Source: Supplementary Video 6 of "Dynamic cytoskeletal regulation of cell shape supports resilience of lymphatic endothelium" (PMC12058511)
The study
The authors image lymphatic vessels in mouse ear skin, including in living, sedated animals, and ask how the cytoskeleton relates to endothelial cell shape and cell-cell contacts in different lymphatic vessel types.

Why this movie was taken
It shows actin in the endothelial cells of a dermal collecting lymphatic vessel, near a valve. It is a closer, faster view of the central region of Video 5, from a 9-week-old LifeAct-EGFP; Vegfr3-CreERT2 mouse on an albino C57BL/6 background, given tamoxifen at 6 weeks. There is no injury or drug test. The single grey channel is LifeAct-EGFP, which marks filamentous actin in lymphatic endothelial cells; smooth muscle cells around the vessel are not labelled. Two-photon imaging, one panel, single plane, stated interval 2.56 s, about 4 min in total (printed clock, min:s). Scale bar 10 µm. The methods say that intravital movies were drift-corrected and averaged over three successive frames.

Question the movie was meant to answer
How does actin at the cell borders and inside these cells behave over a few minutes in the living vessel?

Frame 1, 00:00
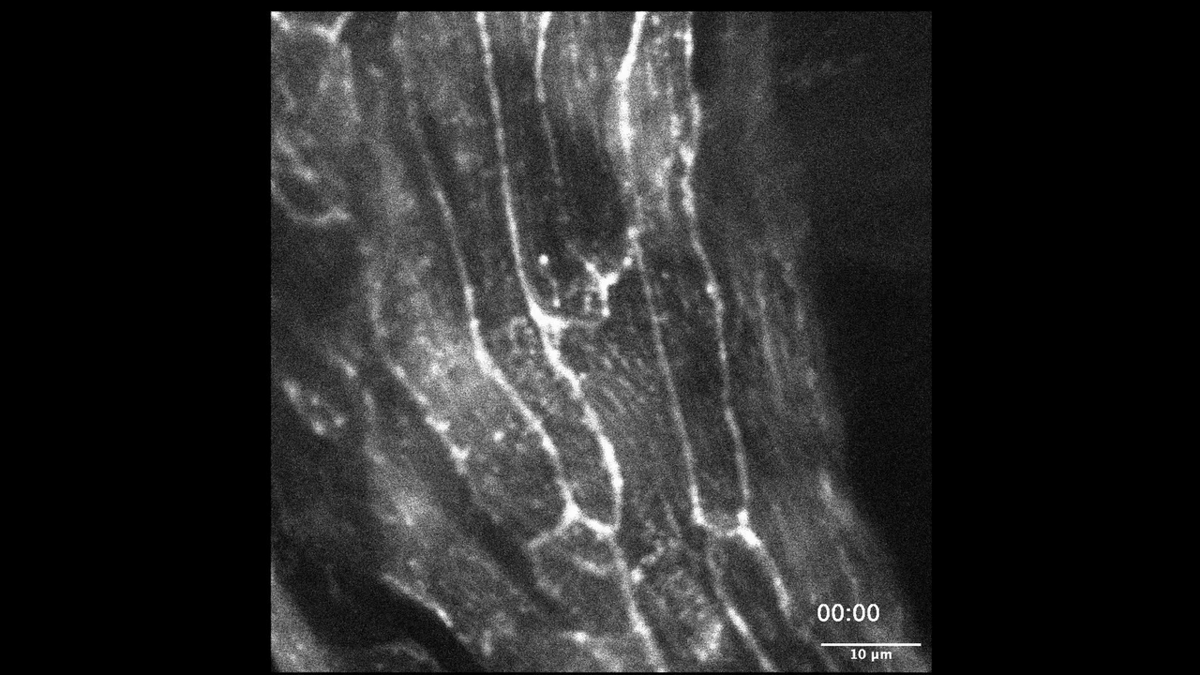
The endothelial cells of this collecting lymphatic form a thin tube that carries lymph onward through the ear skin. In collectors generally, unlabelled muscle outside the wall pumps, valves prevent backflow, and continuous VE-cadherin junctions keep the wall sealed while it is stretched and sheared. Actin supports those junctions from within: a cortical belt couples to cadherin through catenins, while internal filaments carry tension and help set cell shape. With no perturbation applied, the movie asks whether this cytoskeleton is static or keeps remodelling in the resting vessel.

At the start, the cells are elongated along the vessel, some only 5–6 µm wide but several times longer, and LifeAct is concentrated along their shared borders. The long sides are mostly smooth and continuous, as expected of a sealed collector wall, though LifeAct cannot show the cadherin itself or which neighbour owns each filament. F-actin is enriched at corners where cells meet end to end. One central end contact is different: branched, with short spurs and puncta, perhaps a site of active remodelling or overlapping cell edges. Just beyond it, a cell contains fine, parallel filaments, while its neighbours hold diffuse or punctate actin. Dimmer stretches may simply leave the single optical plane, and one frame cannot show turnover.

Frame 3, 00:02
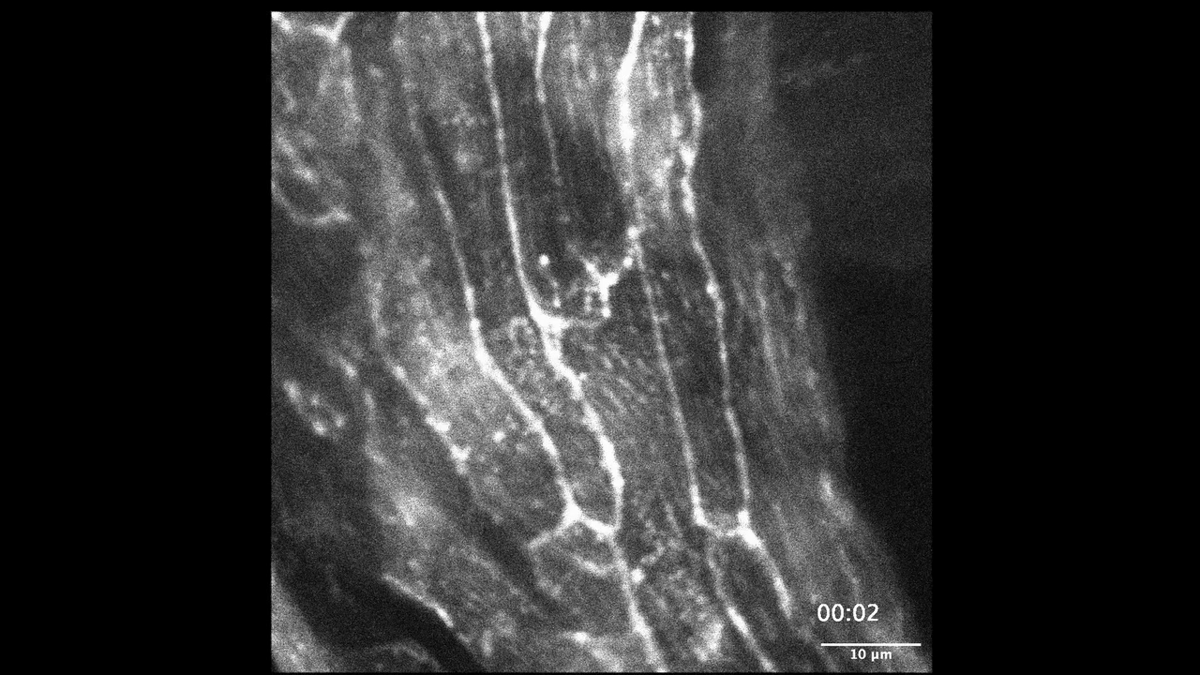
Over these 2.6 s the endothelial cells hold their borders and internal actin in place. The long junctions, the end-to-end corners, the branched central contact and the fine parallel filaments beyond it all match the first frame in shape. LifeAct looks about a fifth brighter, but so does the tissue outside the vessel, so this is an imaging change and not actin assembly. The spacing between borders is unchanged, so the wall did not visibly contract or stretch. Drift correction could hide a sideways shift of the whole vessel, but not a clear narrowing.

This does not mean the actin is static. In other cells, actin networks commonly flow at about a micrometre per minute, which here would be only about 0.04 µm, too little to resolve, and frame averaging may blur faster flicker. Filaments could also exchange subunits within a structure that keeps its shape. The interval therefore rules out only large, rapid rearrangement. Whether the branched contact remodels faster than the smooth sides remains open.

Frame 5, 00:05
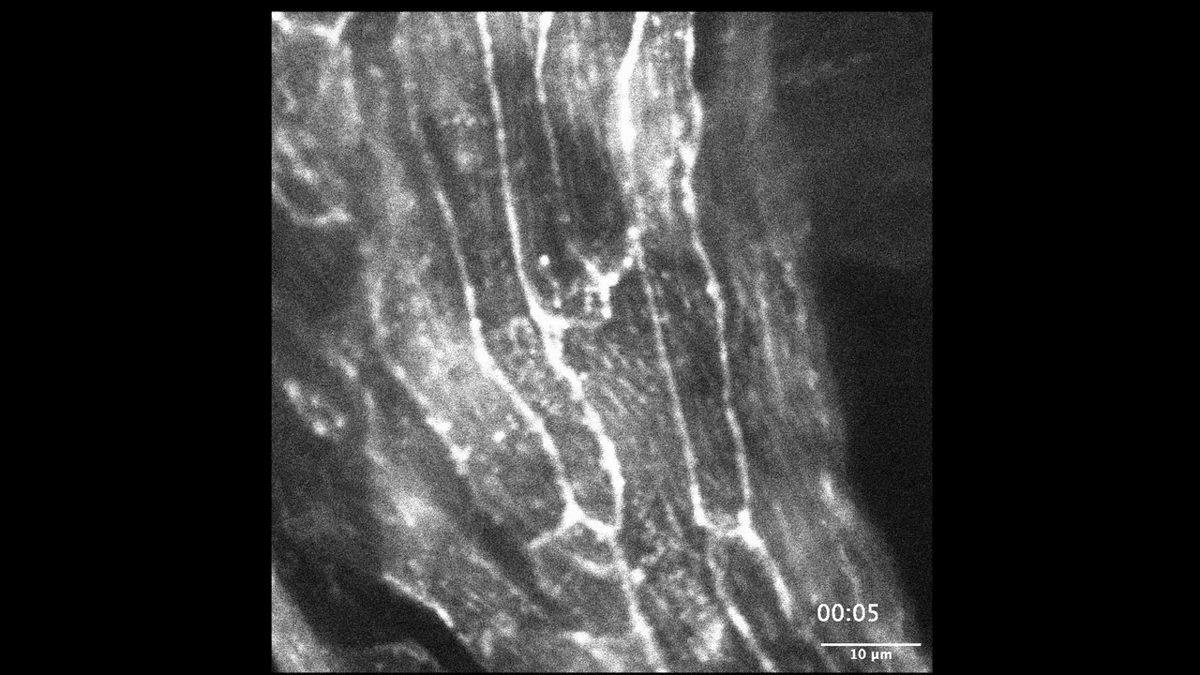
The endothelial cells again keep their borders and internal actin in place, now for about 5 s in total, with no visible contraction or stretching of the wall. The narrow cell near the vessel's edge shows this well: both long borders, a tiny side spur on one of them, and the actin-rich corners at its end contact keep their positions and shapes. Everything is now about 40% brighter than at the start, including the tissue outside the vessel, so the gain does not report more F-actin. Even the branched central contact has not gained or lost a clear branch, so there is still no sign that it remodels faster than the smooth sides.

Between its two corners, the narrow cell's end contact is a broader, dimmer band than its long sides. The two cells may overlap there, or the contact may tilt through the optical plane. The averaging appears to be a running one, since even the grain outside the vessel carries over between neighbouring frames; these frames therefore share raw data, and their similarity is weak evidence against rapid actin flicker.

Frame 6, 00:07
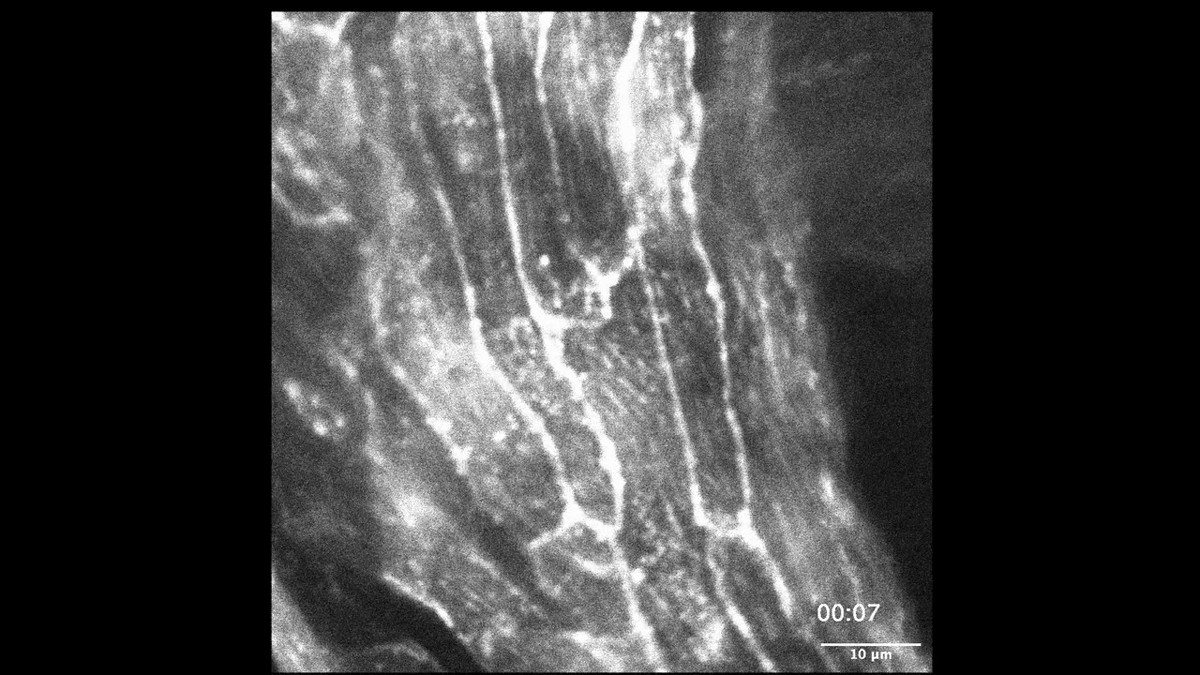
The endothelial cells still hold their shape and actin layout after nearly 8 s. The narrow cell keeps its width, its end corners and the small spur on one long border, and the branched central contact shows no clear gain or loss of a branch. The image has brightened by more than half since the start, inside and outside the vessel alike, so apparent gains in F-actin over these seconds should be discounted. The grain outside the vessel stays partly shared between frames for about 10 s, so this frame is still not fully independent of the first, and fast flicker could be averaged away.

Beside the narrow cell, the endothelium at the vessel's edge contains faint streaks of F-actin running roughly along the vessel, and these also stay in place. They may be bundles bearing tension along the cells, or borders seen obliquely where the wall curves out of the plane. The steady border spacing gives no sign of a muscle contraction, but collectors pump intermittently and some anaesthetics inhibit them in mice (reviewed in PMC13568506), so a quiet interval is unsurprising.

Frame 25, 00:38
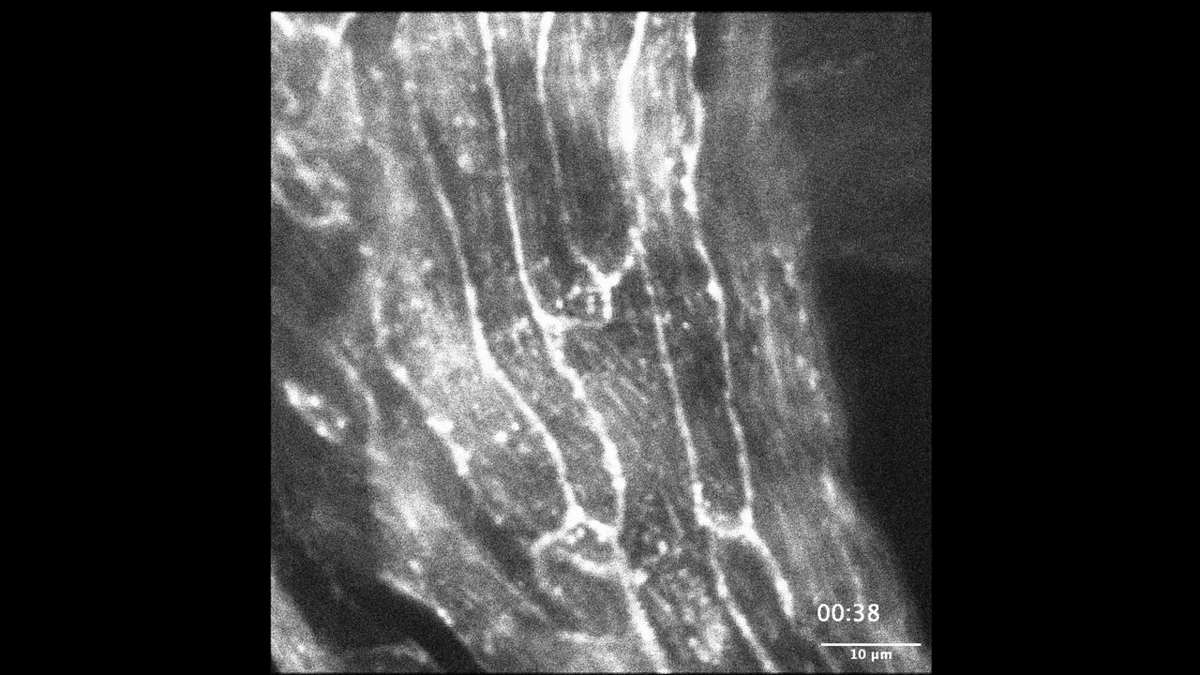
The endothelial cells are now remodelling actin at their end contacts and in their interiors, while their long borders keep their paths. Over about 30 s the branched central contact changes in steps: its thick junction point thins into a cleaner Y, the isolated punctum beside it fades, and small separate puncta become clearer in the pocket between branches. The stretch of long border just beyond the contact slims as well, so the sides are not inert where they meet it. This begins to answer the earlier question: the contact changes its outline, while the smooth sides farther away do not.

Just beyond it, the fine parallel filaments thin out most nearest the contact but persist farther along the cell, and a loop of actin in the neighbouring cell breaks into dots. Puncta also brighten at the lower end contacts, and one appears inside the narrow cell at about 00:33.

Probably, short-lived branched actin assembles and disassembles where cell edges overlap, while more stable cortical bundles hold the sides. A slight focus shift could alter sloping contacts too, and the middle of the vessel does dim a little relative to its edges, though neighbouring borders stay sharp. Border spacing is steady to about 1%, so contraction is not the cause.

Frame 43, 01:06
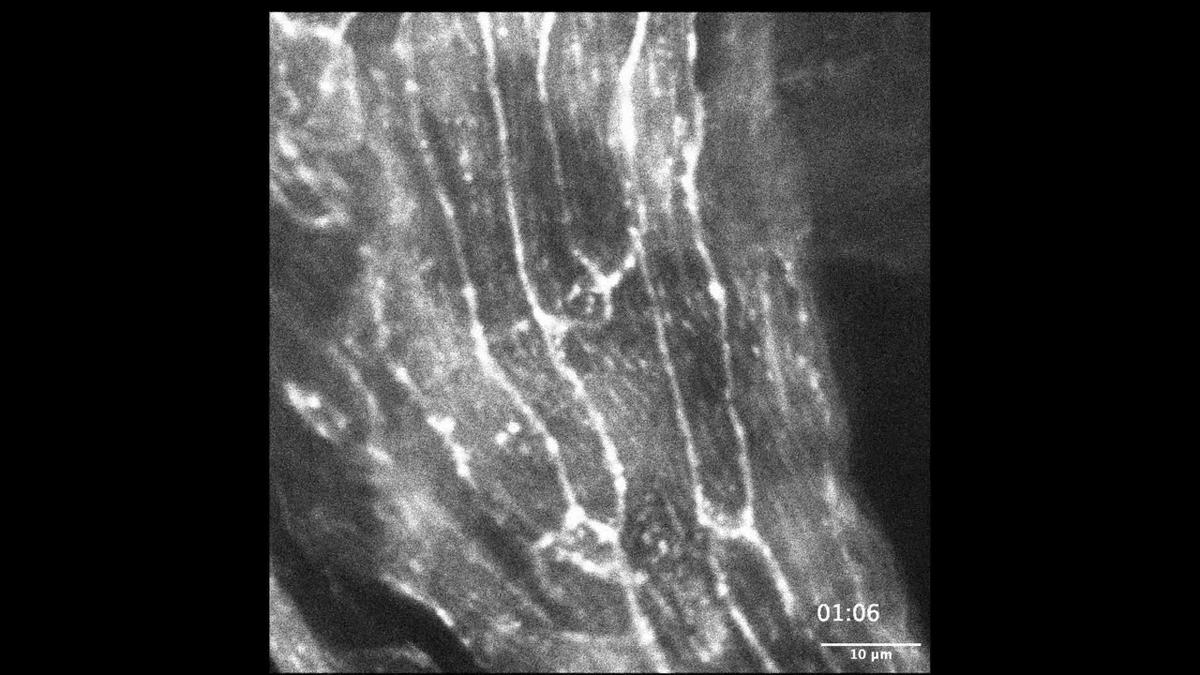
The endothelial cells redistribute actin at their end contacts while holding their long borders in position. At the branched contact, the strut linking its pocket to the neighbouring long border weakens by roughly a quarter without breaking, the connection to the thin upstream border breaks up, and the pocket puncta rearrange, while the Y's arms become stronger. Just beyond, the parallel filaments lose about a third of their contrast and give way to shorter, fainter streaks, and the outer side of the lower loop becomes patchy as its beads brighten. Gains and losses this close together fit local turnover better than sliding of whole cells.

The broad cell's outer border also becomes more beaded, while diffuse LifeAct inside that cell falls by about a tenth. The cell may be losing fine cortical filaments, leaving denser junctional clusters. But the wall curves there, so a slow focus shift could produce both changes, which makes me less certain than at 00:38 that such losses reflect turnover alone. The bright puncta in that broad cell persist, so bleaching alone is unlikely. In the narrow cell, the punctum that appeared at about 00:33 is fading. The steady border spacing again shows no contraction.

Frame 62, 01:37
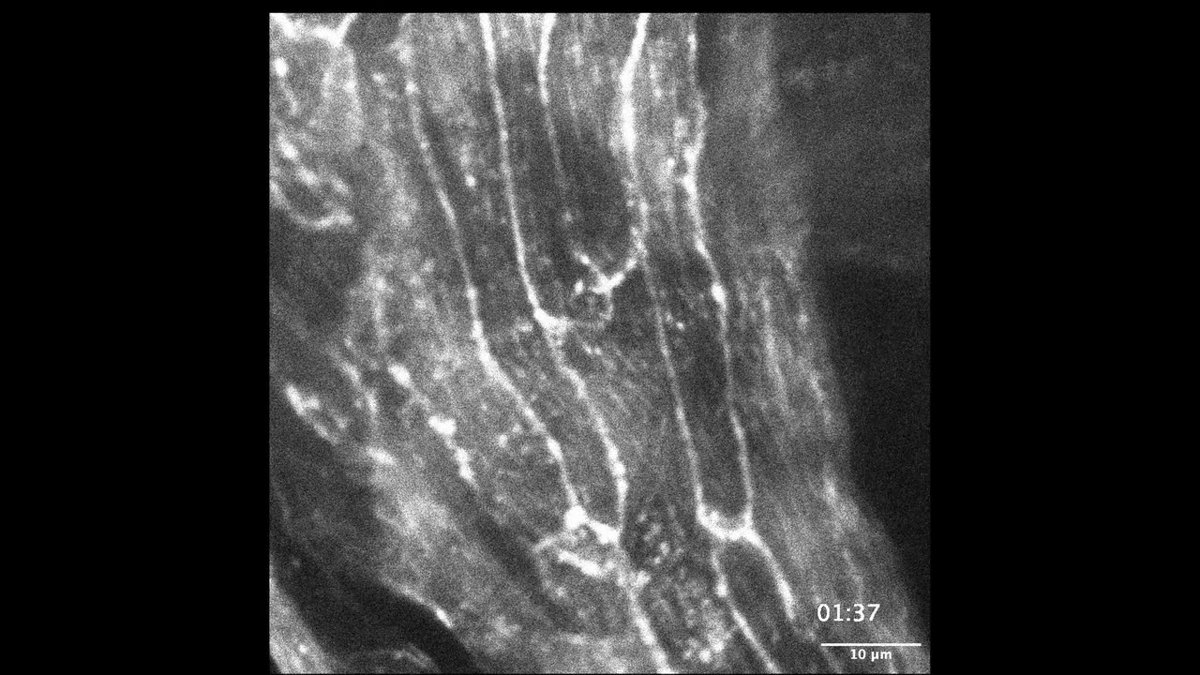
The endothelial cells keep remodelling actin locally, now with gains as well as losses, inside a stable frame of long borders. At the branched contact, the Y persists while its upper arm smooths into the adjoining long border, the punctum beside it brightens, and the pocket rounds into a small dotted ring whose far rim is starting to weaken. The strut remains a thin line, lowest at about 01:15–01:30. In the next cell, short bright dashes of actin appear close to the contact from about 01:30, while the longer parallel filaments farther away stay faint and do not recover. Probably, filaments assemble and disassemble within a few tens of seconds near the contact.

The broad cell's paired bright puncta become smaller and less distinct, and its diffuse actin looks more punctate. These puncta may be short-lived actin patches, perhaps at sites of membrane uptake or adhesion, though LifeAct cannot tell which.

In the narrow cell, the earlier punctum is gone by about 01:15 after some 40 s, and new ones appear close by from about 01:27. Such mixed changes beside sharp borders fit local turnover better than bleaching or one focus drift. Border spacing still shows no contraction.

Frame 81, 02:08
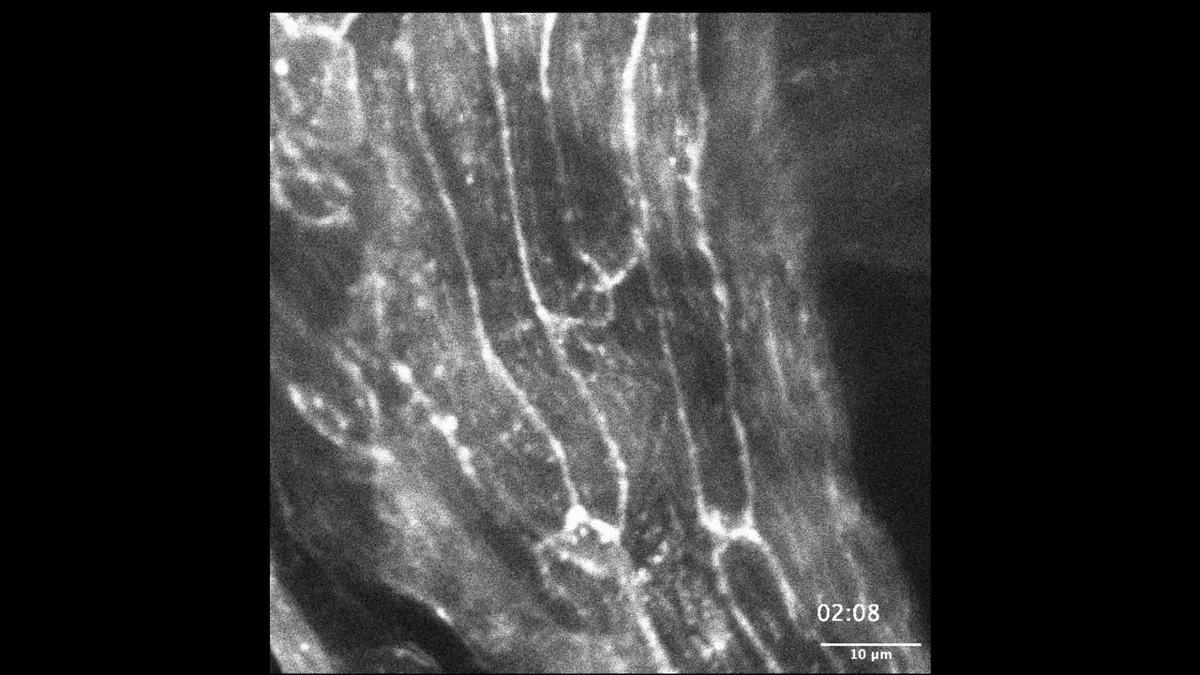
The endothelial cells rebuild actin where they had lost it, so the end-contact remodelling is partly reversible. At the branched contact, the strut from the pocket to the neighbouring long border strengthens from about 01:35, becomes a continuous line by about 01:50 and is slightly stronger than at the start by 02:02. Over the same period the bright punctum beside the Y fades, the pocket's inner dots give way to a cleaner outline, and its far rim keeps weakening. The long border just beyond the contact has slimmed from about 1.6 to 1.0 µm since the start. Probably, actin is disassembling in patches and reassembling along the edge of a cell overlap, though LifeAct cannot show whether the membrane or cadherin moves too.

Just beyond, the oblique filaments fade from about 01:50, while a few long, fine strands become visible beside the narrow cell. The narrow cell's brightest punctum peaks at about 01:42, halves by 01:50 and is nearly gone by 02:00, a lifetime of about 30 s. Both of that cell's long borders also dim by about a third around 01:50, so a slight focus shift may contribute to all of these losses.

The borders keep their paths and spacing. Toward the vessel's other side, several looped outlines sharpen and a side branch forms on the beaded border, which tilting of the wall could also explain.

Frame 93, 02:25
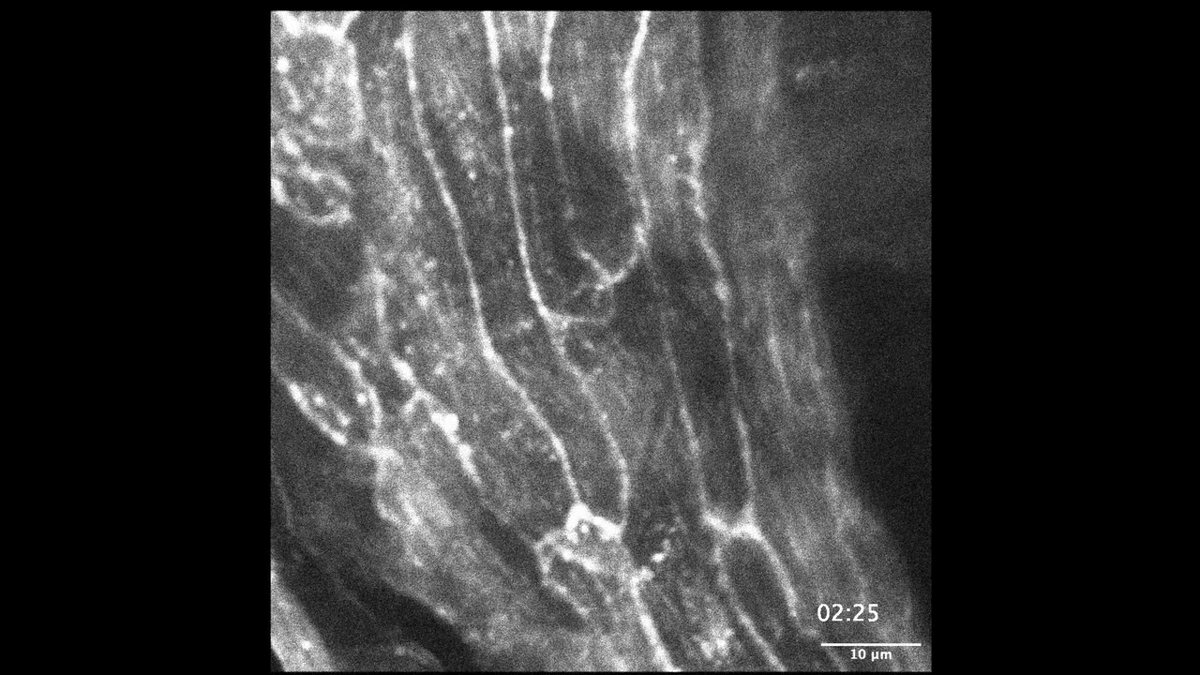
The vessel wall is probably shifting or tilting slightly through the optical plane, so much of this interval's apparent actin remodelling is likely a change in which part of each cell is imaged. LifeAct changes gradually and with opposite sign on the two sides. Toward the looped outlines, the beaded border becomes more continuous and shows a forked side branch, probably a cell corner coming into view, and the lower end-contact loop sharpens. On the opposite side, the narrow cell's inner border and the near side of the loop beyond its end contact dim together. Bleaching would not produce such paired gains and losses, and this strengthens the focus explanation given at 02:08.

Local turnover may continue underneath: at the branched contact the pocket's far rim fades while the Y and the strut remain, and a compact bead appears on a nearby long border that stays sharp. The cells otherwise hold their outlines and spacing, so the wall shows no contraction.

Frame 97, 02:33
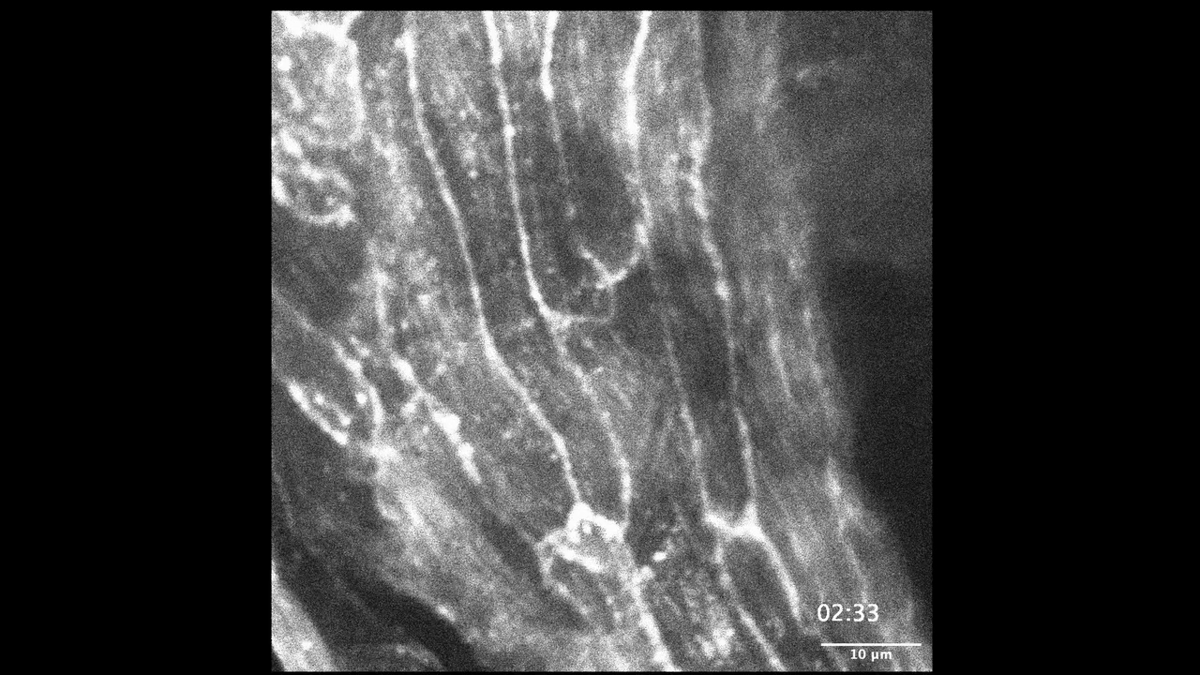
The endothelial cells keep their shape and main actin architecture over these 8 s. The whole image brightens by about a fifth, inside the vessel and in the tissue beyond it alike, so borders and loops that look crisper here do not report new F-actin. Allowing for that, the partial shift of the wall through the optical plane seen by 02:25 is not clearly reversed: the narrow cell's inner border and the thin borders at the vessel's edge remain weak, and toward the looped outlines the forked side branch loses only a little of its contrast.

At the branched contact, the Y persists while the strut weakens by about a fifth relative to the rest of the image, perhaps the start of another disassembly, although the adjoining long border also loses some contrast. Just beyond, fine oblique filaments look slightly clearer, but focus could account for that. Border spacing stays steady, with no sign of contraction.

